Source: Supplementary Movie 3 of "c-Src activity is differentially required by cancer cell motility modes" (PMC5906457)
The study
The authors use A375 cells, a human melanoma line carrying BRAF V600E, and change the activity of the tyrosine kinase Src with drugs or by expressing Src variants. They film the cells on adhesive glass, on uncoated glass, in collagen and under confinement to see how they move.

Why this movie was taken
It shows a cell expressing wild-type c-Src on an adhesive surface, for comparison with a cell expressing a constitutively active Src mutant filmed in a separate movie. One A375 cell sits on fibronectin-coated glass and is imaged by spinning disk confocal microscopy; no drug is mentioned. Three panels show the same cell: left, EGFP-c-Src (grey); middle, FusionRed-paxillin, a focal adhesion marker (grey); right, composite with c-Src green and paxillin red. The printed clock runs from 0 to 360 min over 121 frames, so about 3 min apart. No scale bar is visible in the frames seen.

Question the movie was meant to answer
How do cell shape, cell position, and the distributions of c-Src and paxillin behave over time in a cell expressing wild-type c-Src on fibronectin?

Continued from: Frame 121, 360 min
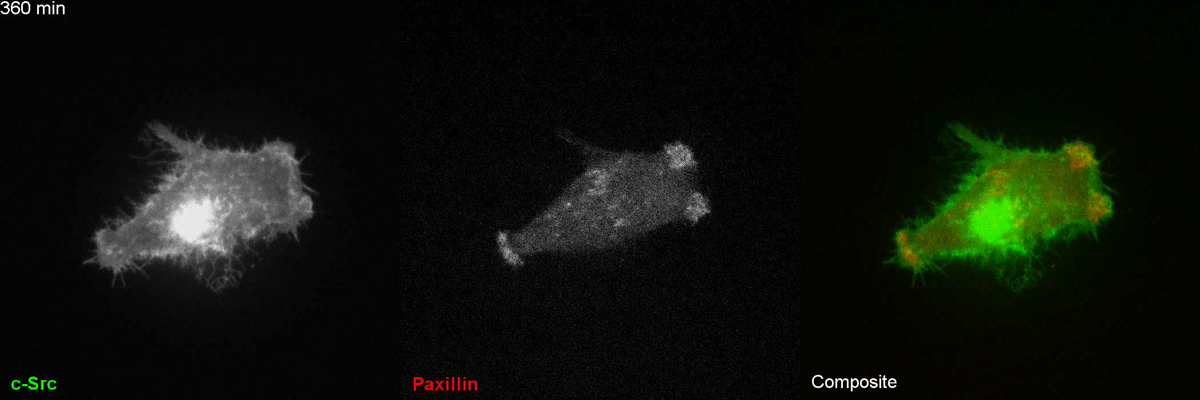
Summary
This melanoma cell grips fibronectin through integrin adhesions marked by paxillin. Actomyosin tension between them probably shapes the margin, while local adhesion turnover decides which sites survive. At 0 min, adhesions surround a rounded cell. By 78 min, flank adhesions are mostly lost and four corners remain. Until about 250 min these corners split, grow, prune and rebuild, making the cell five-pointed by 228 min. From about 255 to 279 min, paxillin drops several-fold at every corner and the sides draw inward, leaving c-Src-labelled processes, many probably retraction fibres. The drop is abrupt while diffuse paxillin hardly changes, so bleaching does not explain it. The lower corner detaches by 294 min, then paxillin recovers elsewhere, reaching roughly its earlier level at three corners. By 360 min the upper-left corner has nearly lost its paxillin, and the cell is elongated between a lower-left band and two right-hand patches. Opposing anchors probably prevented a front from winning. A bright c-Src pool, likely endosomal or Golgi membrane, stays beside the probable nucleus throughout, changing between loose and compact forms.

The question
The movie answers this clearly for shape and position, and partly for protein distribution. The cell changes from rounded (0 min) to four-cornered (78 min), five-pointed (228 min), starlike (279 min) and elongated (360 min), yet remains largely in place. Paxillin moves from adhesions around the margin to the corners, dims, then returns as fewer, broader patches, with streaks also beneath the body. Wild-type c-Src stays perinuclear and diffuse, probably on membrane; at adhesions it stays within about 15% of the level beside them. In the companion movie of the constitutively active mutant, Src is about 2.5 to 3.7 times brighter at paxillin-marked adhesions than beside them, and no comparable perinuclear pool is seen. That fits other work in which the SH2 domain, guided by FAK, targets Src to adhesions [PMC4683442], since opening the kinase frees that domain. A small adhesion pool could still be hidden here, and location does not report activity. The untreated paxillin-only cell in another movie of the study also holds several corners and stays in place for two hours, so this anchoring does not require added c-Src. One cell per condition cannot establish typical behaviour or what wild-type c-Src causes.

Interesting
First, all corners lose paxillin together around 255 to 279 min, then several recover. This could be a cell-wide contractility pulse or signalling change. I am fairly confident in the retreat, because spread area falls by about a fifth between 261 and 279 min while fine fibres on the glass stay sharp, but not in its cause; focus or light stress could contribute. Test with RhoA and traction sensors, focus-locked imaging and lower light doses.

Second, the perinuclear c-Src pool shrinks during the retreat, is smallest near 300 min, and enlarges by about 60% by 324 min as grip returns. Relative to the rest of the cell, its brightness is similar at 0 and 360 min, although the late pool approaches the display limit. Src travels between the perinuclear region and the cell front in other cells [PMC12152665], so adhesion and trafficking could be coupled here. The link is tentative; cell thickness or focus could contribute. Test with Rab11 and Golgi markers, photoactivated c-Src and z-stacks.

Third, late paxillin forms broad, grainy tip patches and marks beneath the body, at least one of which stays in place for about 45 min. These could be a different adhesion type, perhaps fibrillar adhesions or invadosomes. My confidence is low because some early patches are also grainy, and adhesion fragmentation or focus could look similar. Test with TIRF imaging of tensin, actin and Tks5, plus gelatin degradation.

